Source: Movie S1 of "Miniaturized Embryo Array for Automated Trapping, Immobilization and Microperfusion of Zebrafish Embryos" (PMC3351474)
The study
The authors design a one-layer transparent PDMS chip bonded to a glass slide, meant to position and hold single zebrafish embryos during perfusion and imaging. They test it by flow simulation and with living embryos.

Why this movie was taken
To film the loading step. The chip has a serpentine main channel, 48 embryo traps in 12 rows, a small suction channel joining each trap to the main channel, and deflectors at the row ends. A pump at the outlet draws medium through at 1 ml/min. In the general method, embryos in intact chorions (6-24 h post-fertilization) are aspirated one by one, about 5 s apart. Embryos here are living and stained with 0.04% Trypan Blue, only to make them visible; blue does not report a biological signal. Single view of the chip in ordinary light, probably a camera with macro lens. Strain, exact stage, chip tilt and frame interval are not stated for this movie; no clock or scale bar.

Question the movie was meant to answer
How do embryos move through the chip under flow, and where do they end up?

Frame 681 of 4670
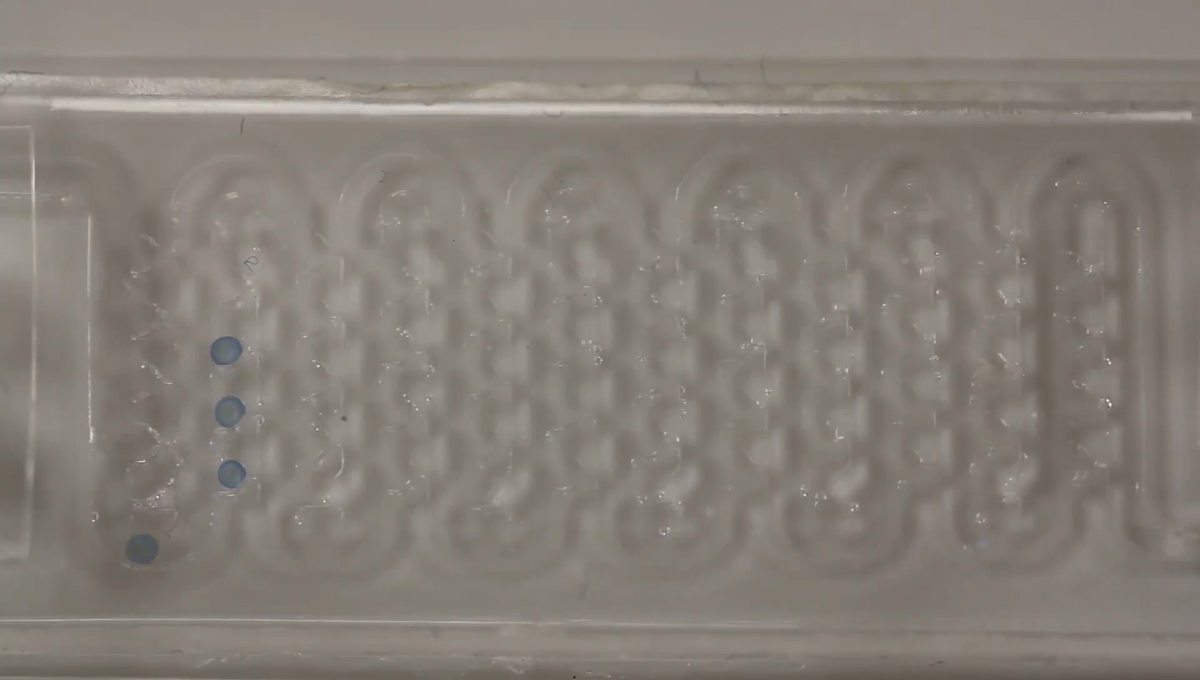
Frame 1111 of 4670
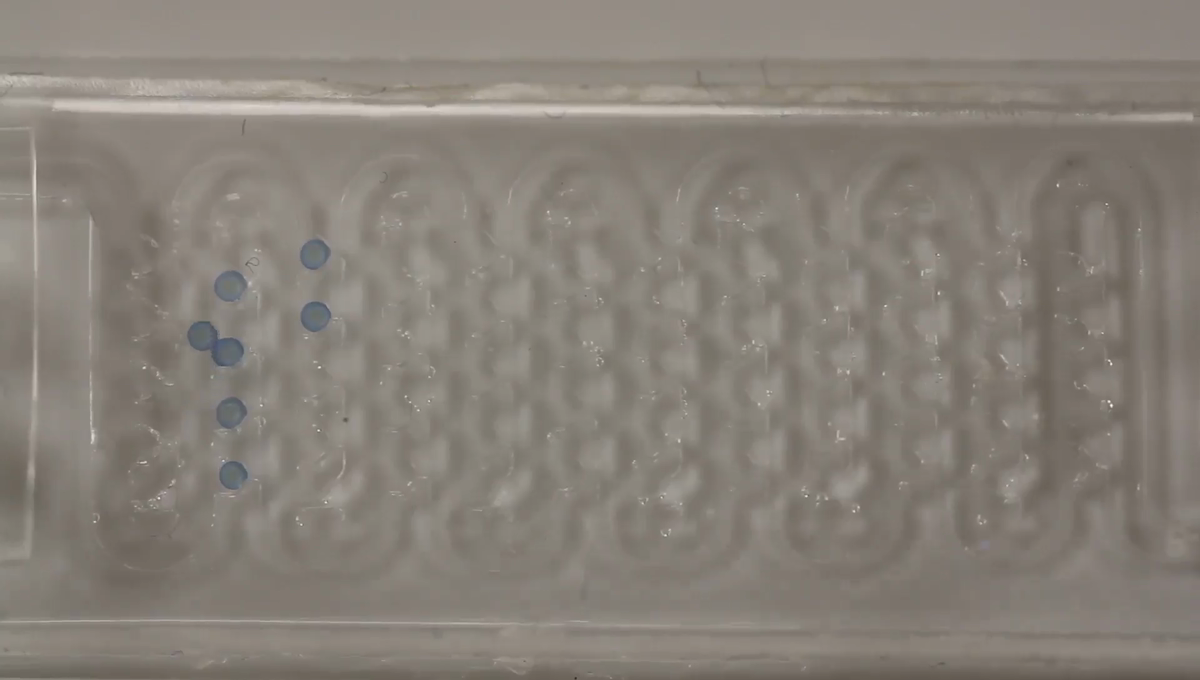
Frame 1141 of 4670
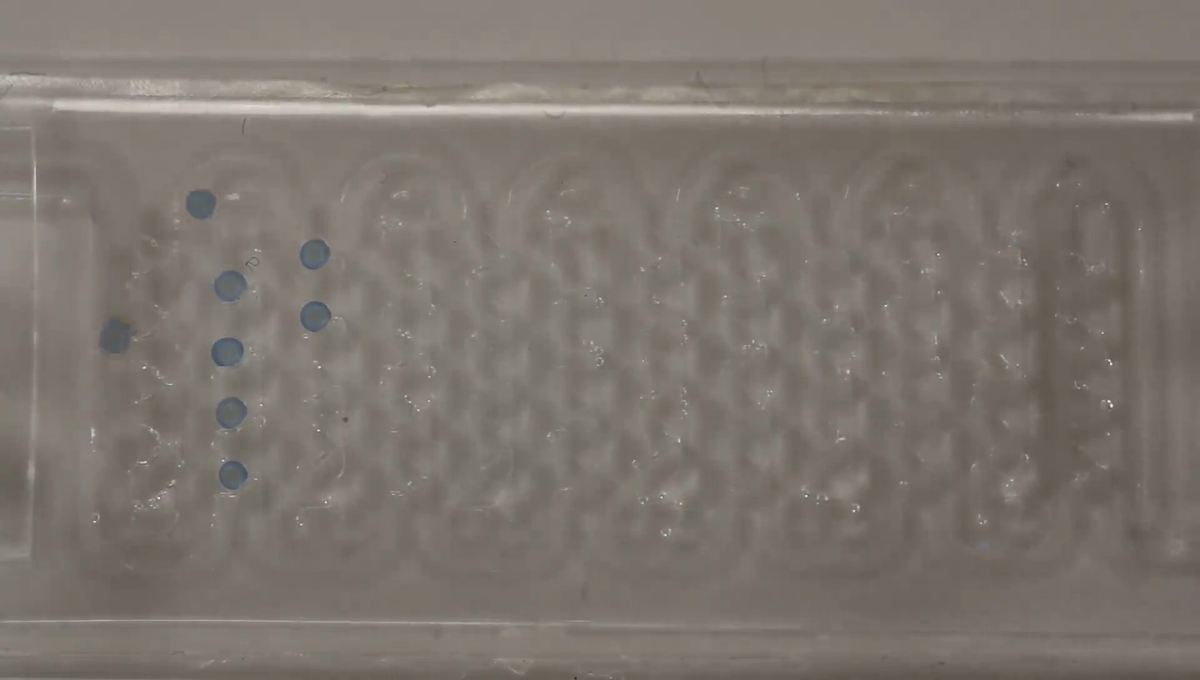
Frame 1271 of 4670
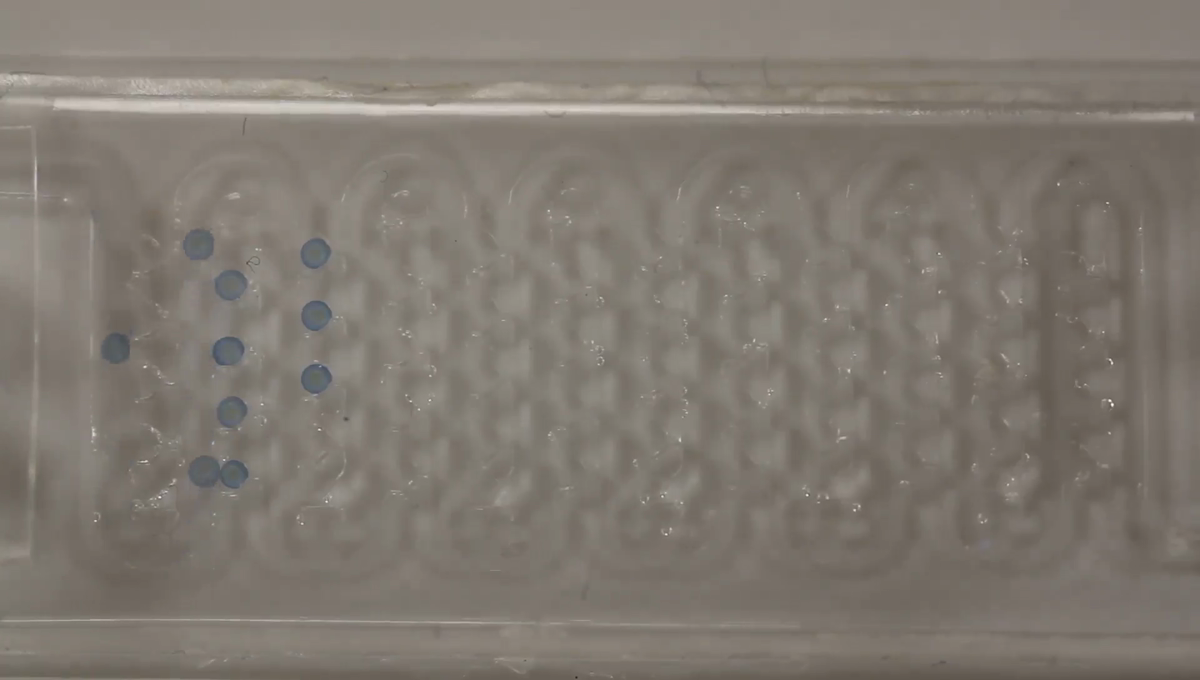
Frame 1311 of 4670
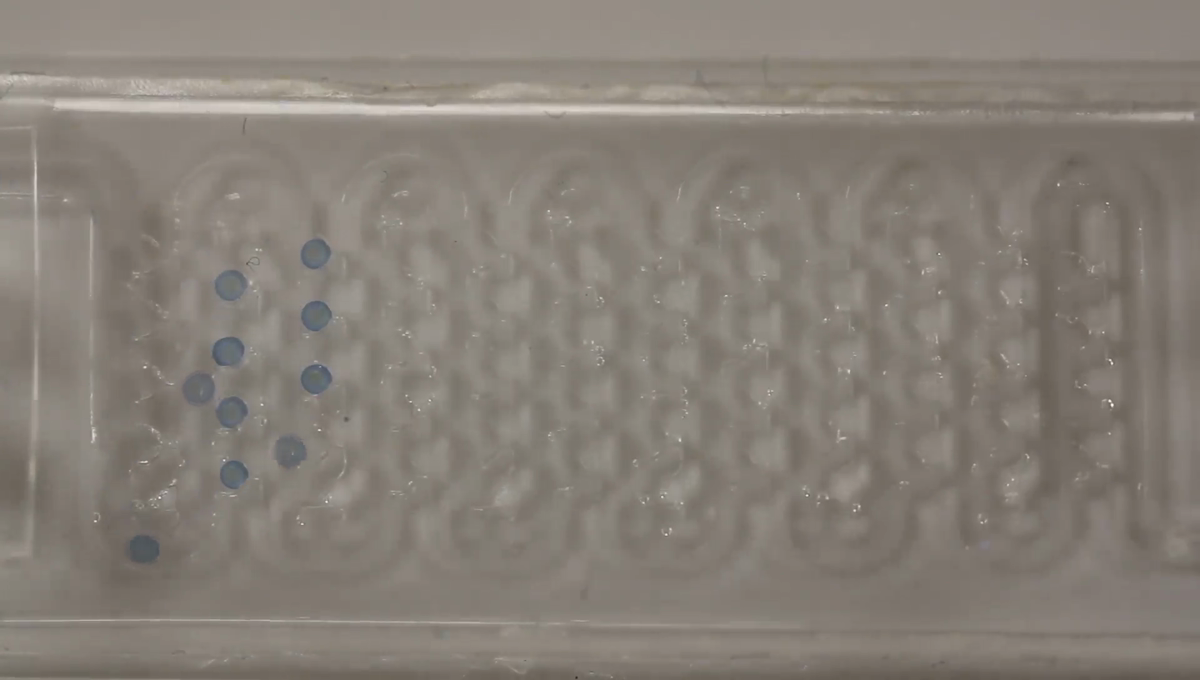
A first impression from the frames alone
The first trap after a bend catches its first arrival only when the neighbouring upstream last trap is still empty. Eight of ten loading rows seem to catch their first arrival in their first trap: rows 1, 3, 4, 6, 7, 8, 9 and 10. In all eight, the last trap of the upstream row was open then (the entry row's for row 1). Rows 2 and 5 are the exceptions. Both sat downstream of an already plugged last trap (visible around 933 and 2264-2331), and the first trap was skipped, twice in row 5, before a later embryo filled it. Counting arrivals up to capture, I get 8 of 8 catches with the upstream neighbour open and 2 of 5 with it plugged. The sample is small and the pattern was found after the fact. Inference: an open last trap may short-circuit the bend, slowing embryos there, or its outflow may push them toward the next trap. Capture would then be coupled between neighbours, with a failure at one row end helping the next row start.

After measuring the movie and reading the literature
Open upstream traps slow embryos entering next row
In one film of a fish-embryo chip, the first trap of a row caught its first embryo in all eight rows entered while the last trap of the row before was open and in neither of two rows entered after it was plugged; embryos do go round the bend more slowly when upstream traps are open, but whether this causes the catches is untested.

As the chip fills, do its rows load independently, or does one row influence the next? The first reader saw that the first trap after a bend caught its first embryo whenever the last trap just upstream was still empty.

The tests that would settle cause cannot be run here: there is no second movie, nobody plugged a trap on purpose, and row 11, the one informative new row, receives its first embryo in the last kept frame.

The count itself is right. I followed 42 embryos; 36 ended in a trap. With the upstream last trap open, 8 of 8 arrivals were caught; with it plugged, 2 of 5. Fisher's test gives p = 0.035, chosen after viewing and resting on two plugged rows, 2 and 5.

The slowing is seen. Median bend speed rises with the number of upstream traps filled: 2.31, 2.77, 3.56, 4.30 and 5.08 half-pixels per file frame for zero to four. It also holds within individual bends (p = 0.0002), though bend 8 did not change from two to three filled traps, and several 'before' states contain one to four embryos. Speed in the entry bend stepped up rather than drifting, which argues against slow pump drift. The physics is simple: each trap drains into the next row, so its flow skips the bend. The source paper's Fig S2 already shows dye short-circuiting through empty traps and following the serpentine in loaded chips.

That slowing causes capture is untested. A pipe-network model tuned to the speeds gives the two missed first arrivals the lowest first-trap suction shares, but it hardly beats trap position over all attempts (AUC 0.84 against 0.81). Speed does not separate catches from skips among plugged passes, and the pattern is not independently visible at other trap positions.

Nor can the last trap be singled out. Every scored plugged attempt also had the whole upstream row full. Speeds hint at a larger effect of the last trap, and the row-11 embryo went faster than the model predicts, but that is one pass. The idea that outflow pushes embryos into the next trap fits the geometry poorly: that outlet lies half a pitch past the first trap.

The nearest other paper, PMC6264106, explains capture by flow ratios in an S-shaped trap array but treats rows as independent. What remains new is the graded embryo speed and the conditional first-trap count.

Verdict: true observation, ordinary hydraulics, thin evidence for capture. It concerns chip design, not embryo biology.

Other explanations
1. Whole upstream row full rather than last trap plugged. In all 5 scored 'plugged' attempts all four upstream traps were full, so capture data cannot separate them. Speed data are mixed: per-trap effect within bends is 1.24 for the last trap and 0.53 for the others, and the one row-11 pass was fast with only the last and two others plugged, both favouring a larger last-trap role; states are few and collinear. The model predicts only a small step, 0.31 to 0.27.
2. Chance, or peculiarities of rows 2 and 5 or of single embryos (size, lateral position, moulding). Two rows carry the contrast, p about 0.02-0.05 after the fact. About 35% as the sole cause of the capture difference.
3. Outflow of the upstream last trap pushes embryos into the next first trap. That outlet joins half a pitch DOWNSTREAM of the first trap (y=222 vs 237 half-size pixels, flow towards smaller y; CAD). Not directly tested (no tracer). About 5%.
4. Ordinary first-trap advantage. The paper simulates highest flow and drag at first traps. It explains first traps catching 10/13 against last traps 6/52, not which first arrivals were skipped. True as background.
5. Tracking or editing artefact: one embryo per fill, no earlier missed arrival in the eight rows. About 2%.

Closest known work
- PMC3351474 (source, opened): Fig S2 shows the bypass in empty versus loaded chips. Left as new: graded embryo bend speed, and first-trap capture conditional on upstream vacancy.
- PMC6264106 (nearest other paper, opened): cell traps along an S-shaped loop with a trap/loop flow-ratio model, ratios of traps 1, 5 and 9 before and after filling. Same: flow share decides capture and filling redirects flow. Differs: single cells; rows treated as independent; no cross-row effect in the parts read.
- PMC4661846 (opened in passages): simulated main-channel velocity rises sharply once a trap is filled. Differs: single trap.
- PMC4070438 (opened in passages): trap/main flow ratio as index of trapping at the first site; cites Takeuchi's serpentine traps. Differs: no cross-row occupancy.
- PMC9416254 (tried, a check, no passages returned; search abstract only): serpentine least-resistance traps.
Seven searches found no paper measuring this conditional capture.

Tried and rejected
- Extending the rule to traps 2-4 with the adjacent upstream trap: pooled 12/12 open against 23/88 plugged, but this is mostly trap position and row 1. By position and without row 1 only trap 1 keeps a signal (7/7 vs 2/5, p=0.046; others p=1).
- Local approach speed as predictor of capture: p=0.22, 0.52, 1.0, 0.54 for traps 1-4.
- Lateral position before first traps: no clear separation by eye.
- Row 11 as an out-of-sample capture test: movie ends first.
- Network model as predictor over 99 attempts: AUC 0.84, hardly above trap position alone, 0.81; position-stratified permutation p=0.0004, or 0.0095 without row 1. Not relied on: a catch always ends a trap's series and the modelled ratio rises as the same row fills.
- Model against 220 individual bend speeds: r=0.92, falling to 0.69 without row 1.
- My earlier statement that the last trap has no special role was too strong; a check leaves it open.

